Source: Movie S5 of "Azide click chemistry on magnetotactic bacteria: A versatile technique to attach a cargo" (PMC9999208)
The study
The authors grow the magnetotactic bacterium Magnetospirillum gryphiswaldense (MSR-1), a swimming bacterium that makes intracellular magnetic particles, with the modified amino acid 3-azido-D-alanine, so that azide (N3) groups may enter the cell wall. They test copper-free click chemistry between azide and DBCO-bearing dyes or beads, and its effects on the cells.

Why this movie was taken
It belongs to the tests with a large cargo. Azide-grown MSR-1 were shaken for 1 h with 10 µm Micromer-DBCO beads, then washed. Single panel, transmitted-light image with a magenta overlay; the large round object is a bead. The paper says the beads fluoresce under 405 nm excitation, so magenta is probably that signal, but no colour key is given. Whether this sample is the GFP strain, and whether the medium is PBS or growth medium, is not stated for this movie. No magnetic field is mentioned. Frame interval and scale bar are not given; the nominal bead diameter is 10 µm.

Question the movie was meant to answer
Are bacteria associated with the bead, in what arrangement, and does the bead or anything around it move?

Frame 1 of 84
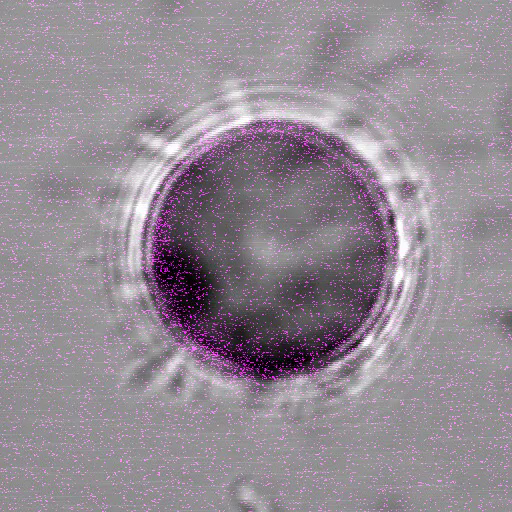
Magnetospirillum gryphiswaldense is a slender helical swimmer, known from other work to carry a flagellum at each pole and an internal chain of magnetite crystals that aligns it with magnetic fields. Its wall-building enzymes can exchange D-alanine in peptidoglycan for azido-D-alanine, and the azide can then bond covalently to DBCO without copper. The experiment probes whether that chemistry lets living cells hold a cargo several times their own length. The difficulty is access: in this Gram-negative cell, peptidoglycan lies beneath the outer membrane, where DBCO fixed to a bead should hardly reach, so bonding would probably need azide exposed at the surface.

Here a bead already appears to carry several bacteria. Short, narrow projections stand out from its rim, most clearly as a group at the lower left and singly along the upper left and top; at roughly 1–2 µm against the nominal bead diameter, they fit cells attached end-on or tilted. Diffraction rings obscure cells lying flat, so I cannot count them. An elongated body below the bead is probably an unattached cell. The probable bead fluorescence is weak, strongest near the rim, and does not mark bacteria. One frame cannot separate click bonding from nonspecific sticking, or show whether flagella are beating.

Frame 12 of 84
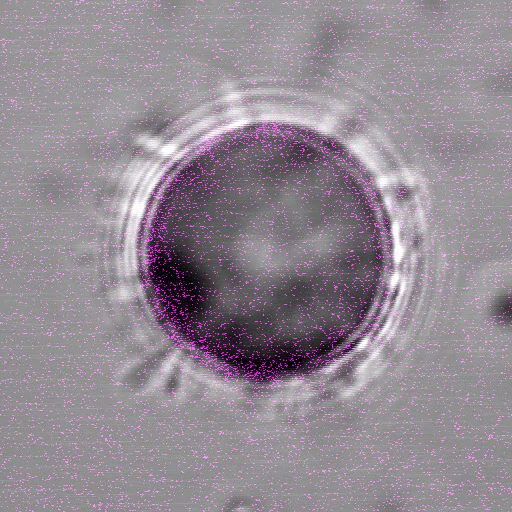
The attached bacteria hold their places on the bead while it shifts slightly, as expected if each is anchored to the surface and not merely hovering beside it. The bead has drifted sideways by roughly 0.2 µm, judged from its nominal diameter, with a turn of only about half a degree, and the lower-left group and the upper-left and top projections went with it, keeping their spacing and roughly their angles. I see no projection detaching. A displacement this small does not show that the cells are pushing: Brownian motion or local fluid flow would do the same, and flagella pulling in different directions around the rim would largely cancel. Stage drift is unlikely, because a fixed dark body below the bead stays in place.

The largest change is among the loose bodies. An out-of-focus body 3–4 µm long, close to the bead's upper-right side at the start, is replaced by a bent one about 2.5 µm farther out and then by nothing. It is probably a bacterium drifting or swimming past, though two cells are possible, and it did not bind. The presumed free cell below has moved away from the bead and almost out of view, while a dark, out-of-focus body, perhaps another cell, has come further into view at the right. The surroundings therefore move independently of the bead, which favours real attachment, though still not click bonding specifically.

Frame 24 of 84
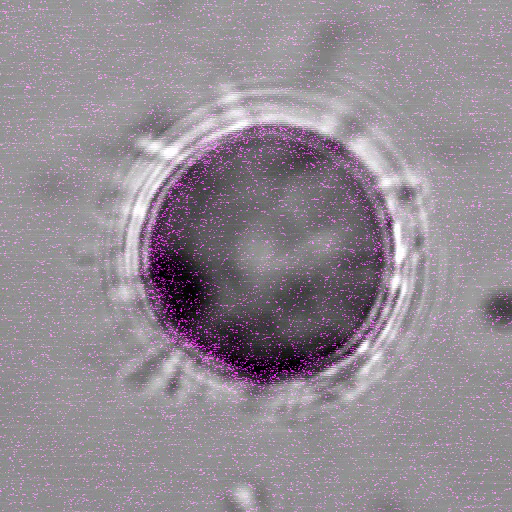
The bacteria remain held on the bead, and neither they nor the bead make any directed movement. The bead rocks by nearly 1° in one sense by mid-interval and then back by the same amount, ending at the orientation it started with and shifted by only about 0.1 µm. The lower-left group keeps its fan of angles and the upper-left and top projections stay at the same points on the rim, so the attached cells ride this small rocking as parts of one body. Such stable angles suggest more than a loose pivot at one pole, perhaps several contacts per cell, though idle flagella would look the same. A swing that cancels itself fits thermal motion; if these cells are generating thrust, it is too weak, too brief or too evenly opposed to carry the bead.

The presumed free cell below has come back into view, mostly in the second half of the interval, so its earlier departure was not sustained swimming away. This short excursion and return fits Brownian wandering, a tethered cell or a reversal. The dark body at the right creeps about 0.3 µm closer to the bead, slowly enough to be passive drift.

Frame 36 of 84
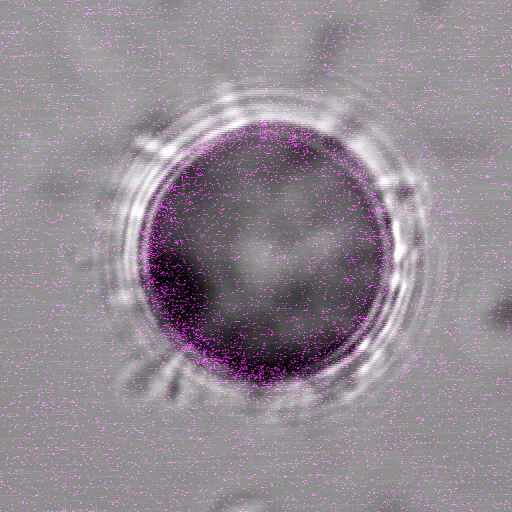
The bacteria stay fixed on the bead, and the assembly still goes nowhere. The bead turns by about 0.7° in the first half of the interval and then stays still, with a shift of less than 0.1 µm, while the lower-left fan and the upper-left and top cells keep their places and nearly their angles. This is a swing of the same size as the last ones, in the sense opposite to the most recent, so it looks like continued small rocking and not the start of propelled turning. Continued stability of the cells supports firm anchoring, but says nothing about whether the bond is the azide–DBCO click. Either the flagella are idle or their thrust is too small or too balanced to move the bead.

The presumed free cell below slips back toward the edge of view, about 0.6 µm, in the first half of the interval, then barely moves. This second departure from the same spot fits a cell jiggling around a fixed point, probably tethered to the glass, better than a free swimmer, though Brownian wandering remains possible. The dark body at the right also retreats by roughly 0.2 µm, so its earlier creep toward the bead was not a sustained approach, and no new cell is seen joining the bead.

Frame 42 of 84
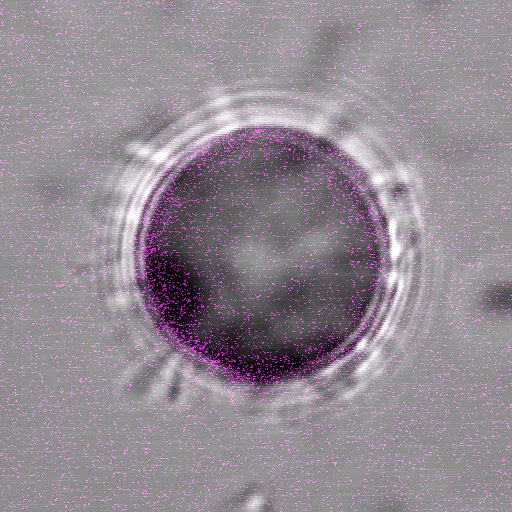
The bead and its bacteria now shift as one assembly, in the clearest movement so far. The upper-left and top cells travel about 0.3–0.4 µm leftward and slightly down, while the lower-left fan barely moves and keeps its angles. The bead's centre shifts only about 0.2 µm. This pattern suggests a turn of a little over 1° about a point near the lower rim, where the assembly may be touching or stuck to the glass, though raster scanning of a moving bead could distort the apparent turn. Faint bodies above and below stay in place, which argues against stage drift. The turn is only about half as large again as the earlier rocking swings. Uneven flagellar thrust could turn the bead, but so could Brownian motion or local flow. No cell visibly detaches, so the attachments hold through this movement.

The presumed free cell below edges back into view again, strengthening the case for tethering. The dark body at the right shifts about 0.6 µm and now looks rod-like, so it is probably a bacterium, but it does not join the bead.

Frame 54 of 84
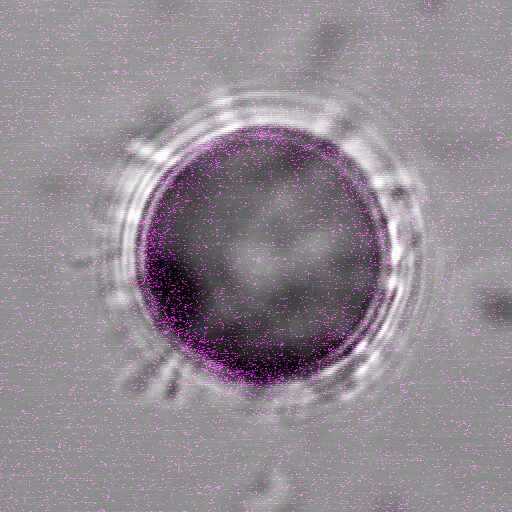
The bead and its bacteria swing partly back. About 0.7° of the last turn, roughly half of it, is undone, nearly all in the first half of the interval; the bead's centre stays where it was and the rim cells return by less than 0.1 µm. The lower-left fan keeps its angles to within several degrees, and no attached cell is seen to leave. Sustained flagellar thrust in one direction should have kept the assembly turning, so the earlier movement was more likely a thermal swing, perhaps with some restoring pull from contact with the glass. Intermittent or reversing flagellar activity is not excluded.

The presumed free cell below becomes more fully visible. Its near end rises only about 0.4 µm toward the bead, while its bright body swings sideways and takes on a curved outline, consistent with a helical cell tilting or changing focus. Such reorientation about much the same place fits a tethered cell, although a loose cell wandering slowly could do it too. The probable bacterium at the right drifts about 0.4 µm along the bead's side without approaching it.

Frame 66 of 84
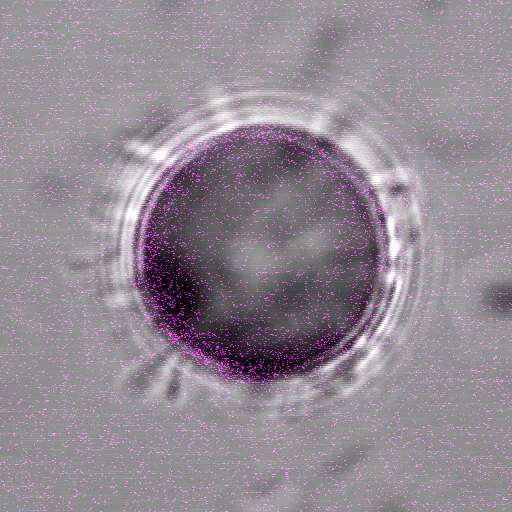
A second loose bacterium probably enters the fluid beneath the bead. A narrow body about 2.4 µm long, within the size range of this species and slanted like a small rod, appears below and to the right of the bead in the second half of the interval, while the presumed free cell is still visible nearby, so the two are probably distinct. It could have swum in, drifted in or risen into focus; a single sighting gives no track, and it does not touch the bead.

The bacteria on the bead stay anchored. The top cell and the right rim shift by a little over 0.1 µm, while the lower-left fan hardly moves, together a turn of about 0.7° that takes back the previous swing. It is no larger than the earlier rocking, too small to show propulsion and compatible with thermal motion.

The presumed free cell fades to a faint blur while its near end slips back only slightly, which points to loss of focus and not to swimming away. The probable bacterium at the right shifts about 0.4 µm along the bead, mostly early, without joining it.

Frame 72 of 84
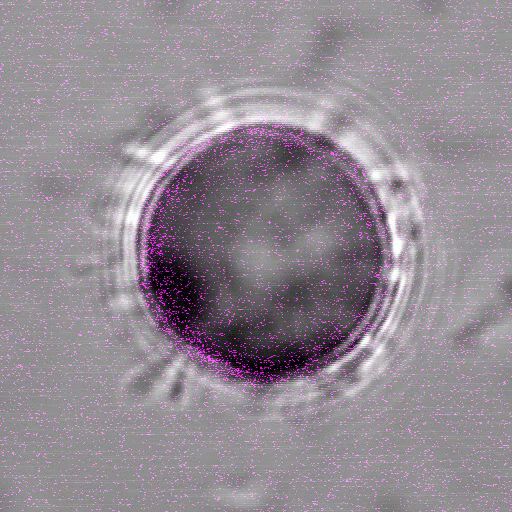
The bead and its bacteria turn again as one body, by a little over 1° in the same sense as before. The lower-left fan slides about 0.2 µm rightward and slightly down and the right rim edges upward by about 0.2 µm, while the top cell moves only about 0.1 µm leftward. Because the fan now moves most, my idea of a fixed contact near the lower rim looks wrong; the bead is turning about a point inside its outline, so it is not rigidly stuck. The cells keep their spacing and none leaves, as expected if they are firmly anchored. Two steps in the same sense could reflect uneven flagellar torque, but in water a free bead this size should turn a couple of degrees thermally within about a second, so propulsion is not shown.

The second loose cell has gone from beneath the bead. A slanted, rod-like body at least 2 µm long appears right of the bead; it could be that cell after swimming or drifting 7–8 µm, or a different one. Its upper end meets the probable bacterium at the right edge, so it might even be that cell swung into the focal plane. The presumed free cell below remains a soft blur, still probably out of focus.

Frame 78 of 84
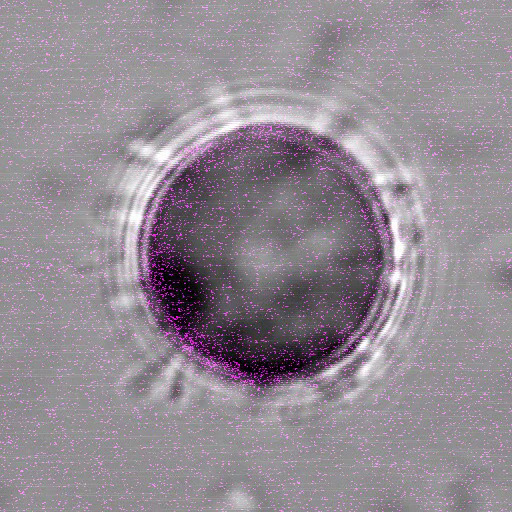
The bead and its bacteria now rock back, reversing nearly all of the previous turn. The top and upper-left cells shift about 0.2 µm rightward and the right rim moves right and down by about 0.2 µm, while the lower-left fan hardly moves. Together this amounts to a turn of just over 1° with a small sideways shift. The reversal weakens the case I left open for persistent flagellar torque and favours thermal rocking, perhaps with some elastic recoil from a loose contact with the glass. Reversing or intermittent flagella could do the same. The cells keep their places through both swings, so their anchoring holds.

The loose, slanted cell to the right of the bead has gone from that place and did not join the bead. A faint, blurred body about 2 µm long has appeared well below and to the right of the bead, about 6 µm from where that cell was; it could be the same cell passing out of focus, or another. The presumed free cell below stands out more clearly again, supporting a focus change over departure. The probable bacterium at the right edge stays there, slightly more in view.

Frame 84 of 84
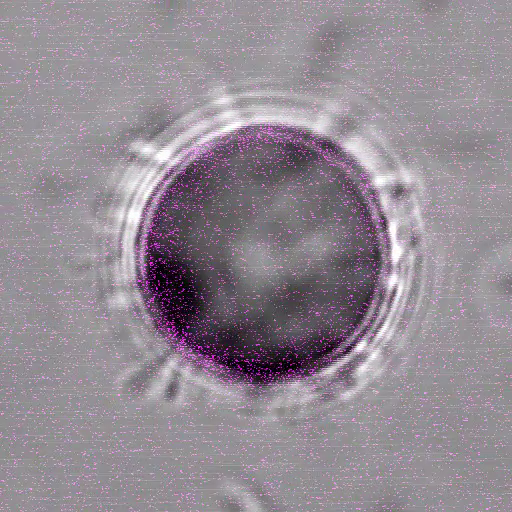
The bead and its bacteria keep rocking back as one body, by a little under 1°, so the bead is again at the orientation it held at frame 54. The lower-left fan, which lagged before, moves just over 0.1 µm leftward, the top cell edges rightward by less than 0.1 µm and the right rim dips by about 0.1 µm. Small swings in both senses fit thermal rocking, perhaps with a loose contact to the glass, better than steady propulsion, although weak or intermittent flagellar beating cannot be excluded.

The cells keep their spacing and, within several degrees, their angles, and across the sampled frames I saw no clear departure or new attachment. The bacteria are therefore firmly held on the bead, several of them end-on or tilted, but only a control without azide or DBCO could credit the click bond.

The presumed free cell below now shows a longer, curved body, consistent with a helical cell tilting or coming into focus. The faint body below and to the right has gone. The probable bacterium at the right slips about 0.3 µm along the bead's side and further out of view, still unattached.

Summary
Magnetospirillum gryphiswaldense can build azido-D-alanine into its peptidoglycan, and azide exposed at the surface could bond covalently to DBCO on a bead. Because the outer membrane covers the peptidoglycan, access is the uncertain step. The bead already carries several bacteria at frame 1, most clearly a lower-left fan and single cells at the upper left and top. Several stand end-on or tilted. These cells keep their places to within about 0.2 µm and their angles to within about 10° through frame 84, so they are firmly held, whatever the bond.

The bead and its cells move as one body, and mainly they rock. The bead swings by 0.5–0.9° in alternating senses up to frame 36, turns a little over 1° by frame 42, takes back about half by 54, turns about 2° in two steps by 72 and returns by 84. Its full range is about 3°, its net turn less than 1° and its net shift about 0.3 µm. Thermal rocking, perhaps with loose contact to the glass, explains this without propulsion. Loose bacteria nearby pass, wander or change focus, and none is seen joining. Real times are unknown, and the file holds only 15 separate pictures, each repeated, so faster motion is unseen.

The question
The movie answers partly. Bacteria are associated with the bead: they stand around its rim singly and in one lower-left group, several end-on or tilted (frames 1, 24, 54, 84). Diffraction rings hide cells lying flat, so neither number nor full arrangement can be given. The bead moves slightly, and its cells move with it (12–54, 66–84), but it shows no sustained travel or rotation. Nearby bacteria move independently (1–12, 24–54, 66–84). In other bacteria, azide-grown cells stuck to DBCO-bearing cells while untreated ones did not (PMC9523781), so click bonding is plausible here. The movie cannot show it, because it has no control without azide or DBCO, nor that the cells generate the bead's motion, because the frame interval is unknown.

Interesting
First, several cells meet the bead by an end. Azide may be more accessible at the poles, or flagella or nonspecific adhesion may make first contact there. I am fairly sure of the posture for the fan, but the cause is a guess, since side-on cells are hidden. Staining cells with DBCO dye and imaging beads in three dimensions, with azide-free controls, would test it.

Second, the attached cells hardly pivot. Several bonds per cell might lock them, or their flagella might be idle. The stability is clear at the sampled frames, but fast wobble could be missed. High-speed imaging with labelled flagella, compared with a non-motile mutant, would separate these.

Third, the cell below the bead repeatedly slips almost out of view and returns without joining, its near end staying within about 1 µm of the same place. It could be tethered, loosely wandering or changing focus, and may expose little azide. I lean toward tethering, but its identity across gaps is unproven. Continuous tracking with dye labelling of single cells would help.

